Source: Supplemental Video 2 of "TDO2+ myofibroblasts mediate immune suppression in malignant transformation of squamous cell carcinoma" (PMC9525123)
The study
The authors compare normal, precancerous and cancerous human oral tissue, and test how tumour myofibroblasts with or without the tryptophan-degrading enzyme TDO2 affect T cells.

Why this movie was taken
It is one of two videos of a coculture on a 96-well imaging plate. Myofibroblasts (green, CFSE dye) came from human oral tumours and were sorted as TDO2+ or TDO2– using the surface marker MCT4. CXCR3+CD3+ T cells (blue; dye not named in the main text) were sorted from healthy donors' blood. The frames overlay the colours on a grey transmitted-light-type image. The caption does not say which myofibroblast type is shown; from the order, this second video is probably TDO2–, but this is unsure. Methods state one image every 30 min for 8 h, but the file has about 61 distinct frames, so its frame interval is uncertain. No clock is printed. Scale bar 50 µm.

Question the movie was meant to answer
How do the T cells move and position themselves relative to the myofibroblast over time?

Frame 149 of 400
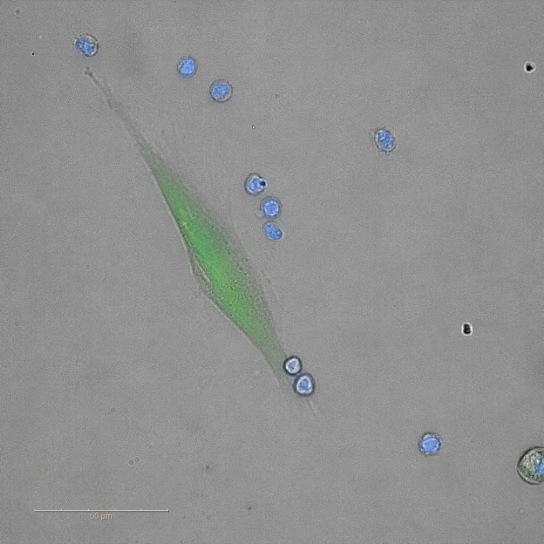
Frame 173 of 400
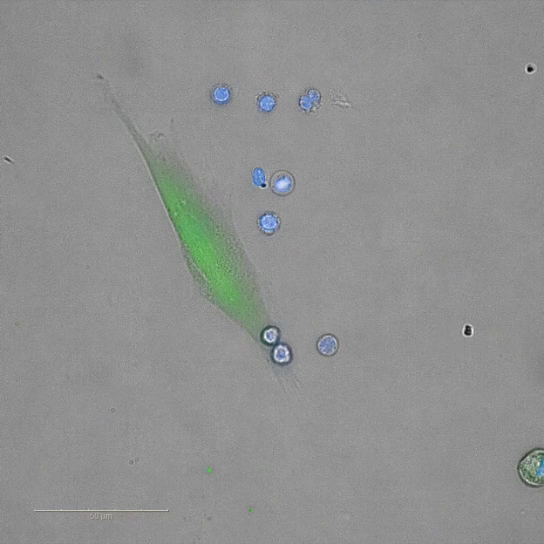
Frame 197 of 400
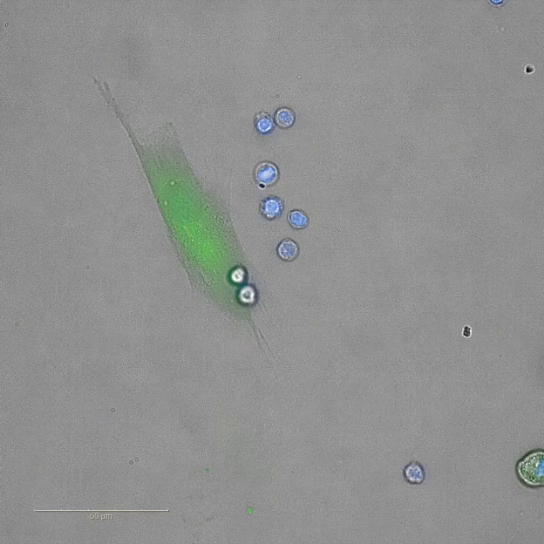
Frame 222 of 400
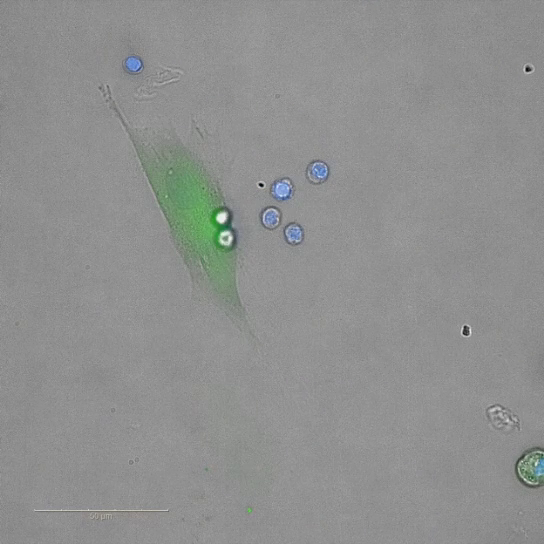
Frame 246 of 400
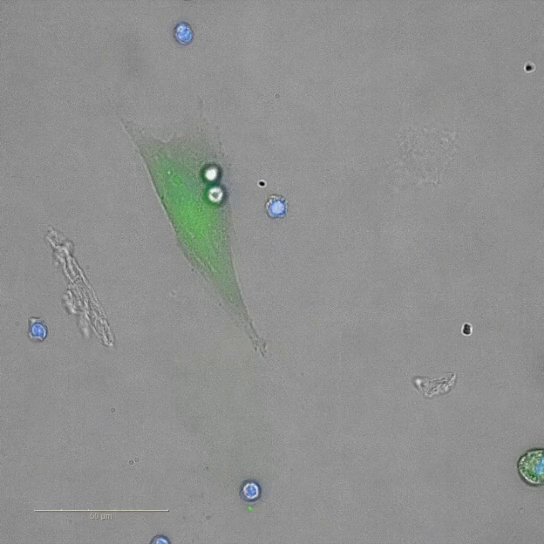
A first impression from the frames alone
An attached T-cell pair crosses the myofibroblast's surface, overtakes the retracting edge, passes the thickest region and stops near the new lamella. Frames: from 149 to 271 the pair covers roughly 80 µm in steps of about 14, 25, 22, 16 and 5 µm, with fixed spacing and order, then nearly stops (271-319). From 197 to 246 the CFSE-rich body hardly moves, so simple carriage by body translocation is not enough. Knowledge: objects bound to a fibroblast's upper surface are usually carried rearward by cortical flow toward the nuclear region. Inference: here transport continues past that region toward the end where a lamella is spreading. This could mean cortical flow still follows the old polarity after the edges have reversed, with the stop marking a flow-convergence zone. Joint crawling or tethering to internal stress fibres are alternatives.

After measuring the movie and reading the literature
Stuck T-cell pair moves along shrinking myofibroblast
In one of one cases, two touching T cells near a tip of a tumour myofibroblast moved about 80 µm along it in roughly three hours, passed the retracting edge and stopped beside what looks like the nucleus; what moved them was not tested, but it resembles the known edge-to-nucleus transport of surface-bound particles.

What is untested comes first: nothing in this movie shows what moved the T cells. Actin is unlabelled, images are 30 min apart, and CFSE granules that might reveal flow were undetectable in the key images.

What is seen, in one pair on one myofibroblast: two touching T cells stick to the lower tip and end beside the nucleus toward the other end. The journey is confirmed; a journey beyond the nuclear region is not.

The clock needed repair. The file holds 17 distinct images, matching one per 30 min for 8 h, but not in order. Image 344 belongs between 222 and 246 by cell shape, and the 6 h panel of Fig 5H fits only if it does. Images 100 and 124 are also swapped. The apparent late backward jump of the pair is an assembly error.

In corrected order the pair covers about 82 µm in six intervals (14.6, 25.6, 22.1, 5.8, 10.5, 4.7 µm), then 1-2 µm per interval. Until image 173 it rides just outside the withdrawing tip. Then it passes that edge and moves over the body: about 38 µm from 197 to 246 against 5.4 µm for the nucleus. Carriage with the body alone therefore fails.

The key correction is the nucleus, inferred from a blue-tinted oval in the upper half of the cell. The pair goes from 59 µm below it to level with it, 11-16 µm to the side, and stops. It passes the CFSE centroid, not the nucleus. Edge to nucleus is the ordinary direction for objects on a fibroblast, and dorsal flow is known above the nucleus. No reversed polarity or convergence zone is needed.

Passive transport is my best guess at about 60%; joint crawling (22%) stays open. The other movie gives mixed evidence. Attached debris and T cells move inward, but the debris stalls while T cells continue, two T cells drift from 6.7 to about 12 µm apart, and one made no headway relative to the CFSE centroid early on. The whole cell end retracts there. It repeats inward movement (1 of 1), not the crossing (0 of 1).

The paper uses the movie only to compare attraction. Fig 5H labels the cell TDO2-negative and shows the pair at successive places without comment; Supplementary Fig 6 and the supplementary methods read add nothing on motion. My searches found no report of T cells carried this way. This is a modest, single new case of a known kind. One-minute imaging with an actin marker and inert beads would decide it.

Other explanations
(1) Joint active T-cell crawling, about 22%. For: T cells easily cover this distance in 30 min; in video 1 attached T cells and debris move at different rates and the T cells separate. Against: one-way motion, kept order, unpolarised shape, arrest for about 2.5 h. Cannot be excluded at 30 min.
(2) Carriage by edge or body retraction as the sole cause, about 15%. For: explains 75-173 (near-constant distance to the lower edge) and much of the video 1 motion, where the whole end retracts. Against for this pair: 197-246, lower CFSE edge 41-45 µm from the nucleus and nucleus moving 5.4 µm while the pair moves about 38 µm.
(3) Drift, splice or misorder artefact, about 3%. Fiducials agree within 0.25 µm; correcting the order makes the motion smoother.
(4) Convergence zone between old and new flows: a special case of the best explanation, about 10% overall; the stop fits, no flow field is visible, and the nucleus-level stop does not require it.

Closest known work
Nearest, opened by passages: PMC5299216: beads on the 3T3 surface near the edge move toward the nucleus at the speed of actin (about 46 nm/s); its introduction says small bound objects are transported toward the nucleus. Same: direction, surface-bound object. Different: 1 µm beads, seconds, lamellipodium.
PMC8043254, opened by passages: fibroblast actin retrograde flow and dorsal cables reach the top of the nucleus. Different: no attached cells.
Abstract only: PMC12849310, cortical flow in detached Dictyostelium without movement of surface particles, a caution; PMC2518865, virus particles carried along protrusions.
Left as new: only that the apparent cargo is a living T-cell doublet on a contracting primary tumour myofibroblast, over tens of µm. My searches found no report of this; classical non-open papers could not be checked.

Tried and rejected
First tracker jumped off the pair in some images and was replaced (checks→24). Unconstrained shape ordering misplaced the earliest images, so it was used only locally with Fig 5H as check. Drift as a cause: rejected. Movement past the nucleus: rejected. CFSE granules as flow markers: none detectable at 222 and 344. Video 1 as a clean repeat: rejected, since the retracting end, changing T-cell spacing, stalled debris and residual stage shifts of up to several px make it mixed; an automatic nucleus track there was not attempted because of crowding.

